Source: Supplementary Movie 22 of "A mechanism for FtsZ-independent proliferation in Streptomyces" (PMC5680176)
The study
Streptomyces grows as branching hyphae that extend at their tips. The authors deleted ftsZ, the gene for the central bacterial division protein, which normally directs cross-wall formation. They ask how mycelium of this mutant responds to mechanical or enzymatic damage.

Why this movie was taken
It belongs to the lysozyme-pulsing experiments. By file order and text it should show ΔftsZ mutant, loaded as small mycelial fragments in a CellASIC ONIX microfluidic chamber in TSB medium at about 32 °C; its own description was not available, so this is inferred. Lysozyme attacks the cell wall. The protocol gives four 20 min pulses, two at 10 then two at 100 µg/ml, with lysozyme-free medium in between; pulse times are not marked in the frames. Single greyscale panel, apparently phase contrast, no fluorescent marker; intact hyphae look dark and lysed ones pale. 151 frames, probably 5 min apart (stated for a companion movie). No clock or scale bar is visible.

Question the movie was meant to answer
What happens to the mutant hyphae over the course of intermittent lysozyme exposure, and where in the mycelium?

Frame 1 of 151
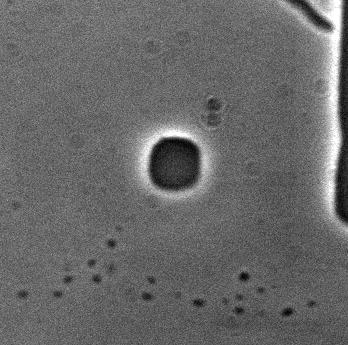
The organism is a *Streptomyces venezuelae* mycelium, a bacterium that grows as branching tubes. In Streptomyces generally, a polar protein complex built around DivIVA directs new peptidoglycan to the hyphal tip, so the tip advances while the older wall behind it stays largely fixed. That wall resists turgor, and lysozyme weakens it by cutting the glycan strands. In the wild type, FtsZ also directs occasional cross-walls, which divide the hypha into compartments and can confine damage. If this is the ΔftsZ mutant, as inferred, it should lack cross-walls, and a breach could empty a long stretch. It need not be one open tube, however: an *S. coelicolor* ftsZ mutant still makes cross-membranes about every 7 µm, and cross-membranes without wall often block diffusion of GFP (PMC4909990). The pulses therefore test whether lysis spreads unchecked, stops somewhere, or leaves segments able to regrow.

At the start, the mycelium occupies only the edge of the field: one short hyphal stretch enters at the upper right and ends beside the chamber wall. It is uniformly phase-dark, so its cytoplasm is dense and its envelope apparently still holds. Its blunt end could be a growing tip or a resealed break from fragmentation; one frame cannot tell. No branch, lysed pale stretch or cross-wall is evident. The square post and scattered specks are probably chamber features or debris, leaving open medium for growth.

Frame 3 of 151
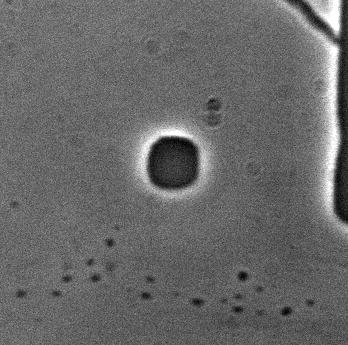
The hypha is alive and extending at its end. Over about 10 minutes, if frames are 5 minutes apart, the blunt end beside the chamber wall advances in both intervals and now meets the wall. It gains roughly two hyphal widths, well beyond the slight drift of the chamber post. The new stretch looks narrower than the older tube behind it, as expected if fresh wall is laid down at the apex. This favours a growing tip over an inert stump, though a resealed break that has re-established polarity would look the same. Sliding of the whole filament is less likely but cannot be excluded, because its rear lies outside the field.

Growth like this needs turgor, wall precursors and probably an active DivIVA-based polar complex, none of which requires FtsZ. The hypha stays phase-dark throughout, with no sign of lysis, so lysozyme has either not yet arrived or has not breached the wall.

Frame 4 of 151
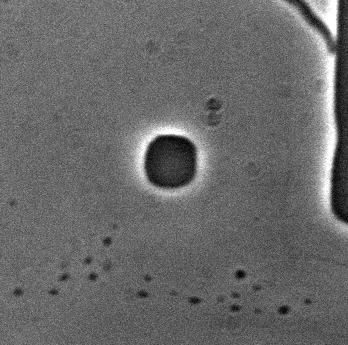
The tip keeps growing after it reaches the chamber wall, and the wall now steers it: the end of the hypha turns and runs along the wall instead of stalling or buckling. After allowing for the small drift of the whole field, it has gained about one hyphal width in this single interval, so contact has not obviously slowed it. The older tube behind stays almost in place while the last stretch bends. This fits apical extension of a young, flexible end, although pushing from the unseen rear could also contribute. Probably the polar growth zone stays active while the obstacle deflects the axis, either by bending the new shaft or by shifting where wall is inserted.

The older hypha remains phase-dark, so the cell still appears turgid and unbreached. The extreme tip looks paler, but it lies in the wall's bright halo, so this is not evidence of lysis.

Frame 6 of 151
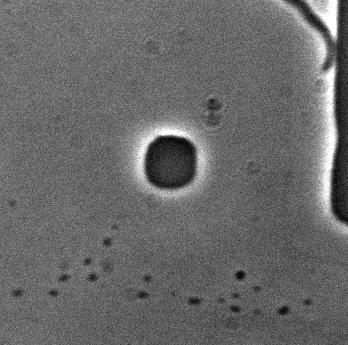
The hypha keeps extending at its tip, but its growth axis now points away from the chamber wall. The end adds about one hyphal width in each of the two intervals, with no obvious slowing. It first heads down beside the wall, then swings off it into the open medium, so my earlier reading that it would run along the wall held only briefly. The convex side of the bend still touches the barrier.

The turn could arise if contact displaced the tip's wall-building zone, probably organised by DivIVA, to one side. Alternatively, the advancing shaft may be wedged against the wall and flexed elastically. The older tube bows only slightly while the young end turns strongly, which fits either.

The tip is clearly dark once it emerges from the wall's glare, which supports its earlier paleness being optical. No part of the visible hypha has lysed, so its envelope still appears to hold turgor; whether lysozyme has reached it remains unknown.

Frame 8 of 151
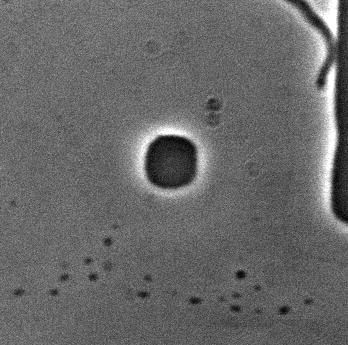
The hypha keeps extending at its tip, now on a nearly straight course obliquely away from the chamber wall. The tip gains about one hyphal width in each interval, much as before, so neither the contact nor the turn has clearly slowed it. The strong deflection has stopped increasing, and the newest stretch even points slightly back toward its original downward course. This suggests that once the apex is free of the obstacle, its wall-building zone inserts material fairly evenly around the tip again. Elastic straightening of the thin new shaft could also contribute.

The bend stays against the barrier and the older tube barely shifts while length is added beyond them. That strengthens the case for apical growth over sliding from behind, though the rear is still unseen.

The whole visible hypha, including its blunt end, remains phase-dark. The cell therefore still appears to keep its contents and enough turgor to drive extension; no lysozyme damage is detectable yet, and no branch has emerged.

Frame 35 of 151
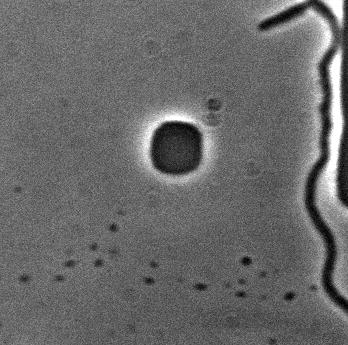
The mycelium has gone from one growing tip to at least two. The first hypha ran parallel to the chamber wall, past its corner and out of the field, so its tip can no longer be followed. Before leaving, it was adding about one and a half hyphal widths per interval, somewhat faster than earlier. Its older bends keep their shape while length is added beyond them, which supports apical growth over a fixed wall. It also meanders past the corner, clear of the barrier, so contact cannot explain every turn; the apical growth zone probably shifts sideways.

A second tip has since extended back into the open medium from near the older tube, adding about one width per interval. This is most likely a lateral branch, with a new polar complex established behind the first tip, although its junction lies at the field edge.

All clearly visible hyphae remain phase-dark. The stretch beside the wall is slightly uneven, which could be incipient branching or wall stress, but no lysis is evident.

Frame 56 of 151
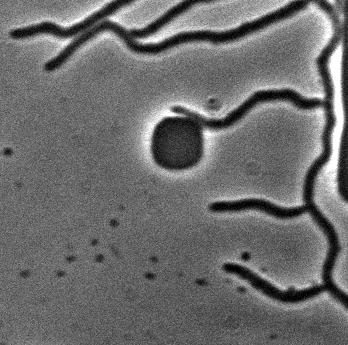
The mycelium has switched from extending a few tips to branching along its older length. Three lateral branches now grow from the main hypha, all into open medium; the upper one leads and was probably first to form. It arises near a slight bump seen in frame 35, which favours incipient branching over wall stress there. The lower two leave from the outer side of bends. In Streptomyces generally, DivIVA clusters mark new branch sites and often favour such curvature; the dense wall opposite could also bias the side.

The two lower branches each add about one hyphal width per interval, while the trunk's bends hold. The upper branch meets the post and slides past it. The earlier branch meets a hypha that entered from outside the field, then turns away, with no sign of fusion.

Nearly all hyphae remain phase-dark and growth has not paused, so no lysis is evident. One trunk stretch beside the wall looks greyer, but it lies in glare. Branching without FtsZ multiplies tips, any of which could later be breached.

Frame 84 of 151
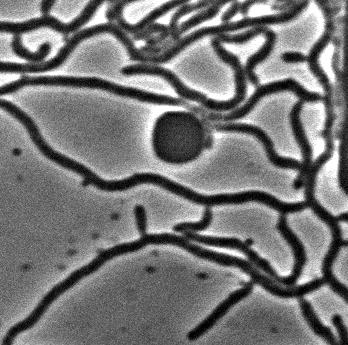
The mycelium is now amplifying its tips: branches that were single filaments at frame 56 have produced their own branches, filling the open medium over roughly 140 minutes at 5 minutes per frame. Two new branches, one on the trunk and one on the arching lower hypha, emerge on the outer side of bends, adding to the case for curvature-biased branch sites, though branches also leave straighter stretches. The newest free tip still adds about one hyphal width per interval, so more tips have not obviously slowed each one. Polar growth therefore seems well supplied with precursors.

One branch that ran nearly straight into the post bows as its tip presses on. This looks like buckling under the force of growth, and it strengthens elastic flexing as an explanation for the first hypha's turn at the wall. Tips meeting other hyphae turn or apparently cross, without clear fusion.

The hyphae remain mostly phase-dark; greyer patches lie where they crowd, overlap or press against structures, so lysis is still not evident.

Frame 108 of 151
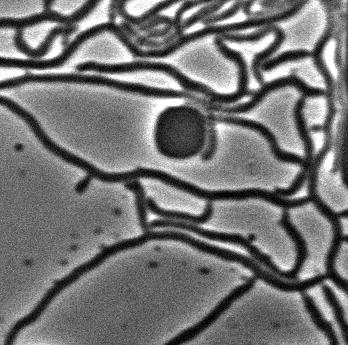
Growth across the mycelium has stopped, and it stopped almost in step. For the first three or four intervals after frame 84 the tips kept their full speed: the longest free branch above the post added about 1.3 hyphal widths per interval, to about five in all. Within one or two intervals, by about frame 89, it halted, as did the other visible tips, and none gains clear length through frame 108, about 95 minutes at 5 minutes per frame.

Contact could explain the branches now touching neighbours, but not the free tips or the short stub on the central hypha. So sudden and shared a halt points to a common cause, probably lysozyme damaging the wall, since growing apices need intact peptidoglycan and turgor. Lost turgor or a disturbed polar complex could produce the arrest; a medium change or other stress remains possible.

The hyphae stay phase-dark and connected, so arrest has come without visible lysis. They thin by roughly 5% over the first hour after the halt. That fits a small fall in turgor, though a slight focus change could do the same.

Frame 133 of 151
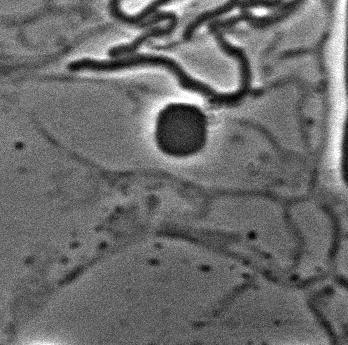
Most of the mycelium has burst, after staying dense and almost motionless for about 170 minutes since growth stopped. The collapse takes only about 15–20 minutes. Hyphae at the far upper edge turn to pale ghosts by frame 123, and by frames 124–125 trunk and young branches alike have lost their dense contents. Some rupture sites show: at frame 123 a pale bubble about three hyphal widths across stands at a small bud on the lower arching hypha, and material spills from the tip of the stub on the central hypha. Turgor is therefore probably forcing cytoplasm or membrane out at weak sites, including a tip and a bud. With several sites visible, this is not one breach draining a wholly shared cytoplasm.

The loop above the post and part of the tangle stay dark. The loop grew as a branch from a hypha beside the tangle; that parent empties later, around frames 126–131, up to near the loop's base. Something probably closes the loop there, perhaps a cross-membrane, which can form without FtsZ (PMC4909990), or local resealing, but overlapping hyphae hide it. The dark knob on the loop is a short stub that touched the neighbouring hypha before the arrest, so it looks like a contact, not a resealed junction.

Growth had resumed just before the burst: a tip at the tangle's edge has pushed out since about frame 120, by about a fifth of a width per interval, and a second tangle tip extends from about frame 130. The loop's own tip hardly moves.

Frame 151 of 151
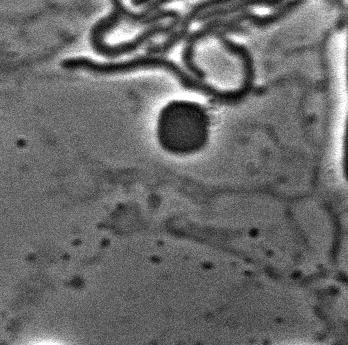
The surviving part of the mycelium is regrowing, while the lysed part shows no recovery. In the tangle at least three dark tips extend. The one already advancing at the tangle's edge runs beside the loop, then from about frame 140 doubles back on itself. The second also grows toward the loop and meets it. A third emerges beside the loop's base, either as a new branch from the outer side of that bend or as a tangle hypha passing over it; it descends, meets the loop around frame 148 and turns along it. It adds roughly half a hyphal width per interval, against about 1.3 before the arrest.

The loop's own free tip gains only about one width in all, despite staying dark. Its polar growth complex may be damaged, with growth now coming from other poles.

The ghosts fade further, and some remaining darker pieces disappear, probably through continued wall digestion or washing away. None visibly refills. Dense survivors beside empty tubes show that lysis stopped short of the whole network, so these segments were probably sealed off or already isolated without FtsZ; the barrier itself is not resolved, and protection by crowding remains possible for the tangle.

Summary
The mycelium grows by adding wall at hyphal tips, probably through DivIVA-based polar complexes; if the genotype is as inferred, this does not need FtsZ. Times assume 5 min per frame. One tip extended and was deflected by the chamber wall within 25 min (frames 1–6). The older tube then branched, often on the outer side of bends, and by about 7 h (frame 84) a network filled the field. Growth then failed abruptly: tips adding about 1.3 hyphal widths per interval halted together by about frame 89 (about 7.3 h), while hyphae stayed phase-dark and thinned slightly. After about 175 min of arrest most of the network burst within 15–20 min (frames 122–126, about 10.2 h), with a bubble at one bud and material spilling from one tip; the kymograph shows the hypha above the post emptying near frame 124. One loop and part of the adjoining tangle stayed dense. One tangle tip had restarted just before the burst, and tips there grew until the end (about 12.5 h), more slowly than before. The lysed tubes never refilled.

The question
The movie answers this partly. Hyphae first grow and branch, then arrest (about frame 89), then mostly lyse (frames 122–126). Lysis takes old trunk and young branches alike, while the loop above the post and part of its tangle survive and regrow (to frame 151). Frames 122, 123 and 126 show the collapse best. Damage therefore did not empty the whole mycelium, despite the inferred lack of FtsZ, and breaches were visible at more than one place. The movie cannot say which pulse or dose acted, because pulses are unmarked. Nor does it resolve what sealed the survivors; genotype and lysozyme are themselves inferred.

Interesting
1. Tips stopped nearly three hours before the network burst. Apical wall synthesis may fail, or turgor fall, long before the envelope breaks; perhaps an earlier, weaker pulse stops growth and a later one bursts the hyphae. The order is clear, the cause a guess. Supplementary Movie 23 of the same paper, whose conditions I could not confirm, shows the same order, with about 30 frames between halt and lysis. Fluorescent D-amino acids, tagged DivIVA and logged pulse times would test it.

2. The loop survived although the hypha it branched from emptied around frames 126–131, and other ghosts lay only a few widths away. Unequal lysozyme delivery therefore explains it poorly; a barrier near the branch base seems likelier. Cross-membranes form without FtsZ in *S. coelicolor* and can block GFP (PMC4909990), so one may have been there already. I am moderately confident of the boundary, not its nature, because tangled hyphae overlap there. A membrane dye with cytoplasmic GFP, photobleaching before lysis and electron tomography would test it.

3. Where ruptures could be seen, they were at a tip and a bud, and one tip had restarted growth minutes before. Sites of wall insertion may be the weakest points, with renewed growth adding to the strain. Afterwards the loop's old tip gained only about one width while other tips extended, so damaged poles may be replaced by others. Both ideas rest on few sites; faster imaging of the burst and DivIVA-fluorescent protein through recovery would test them.

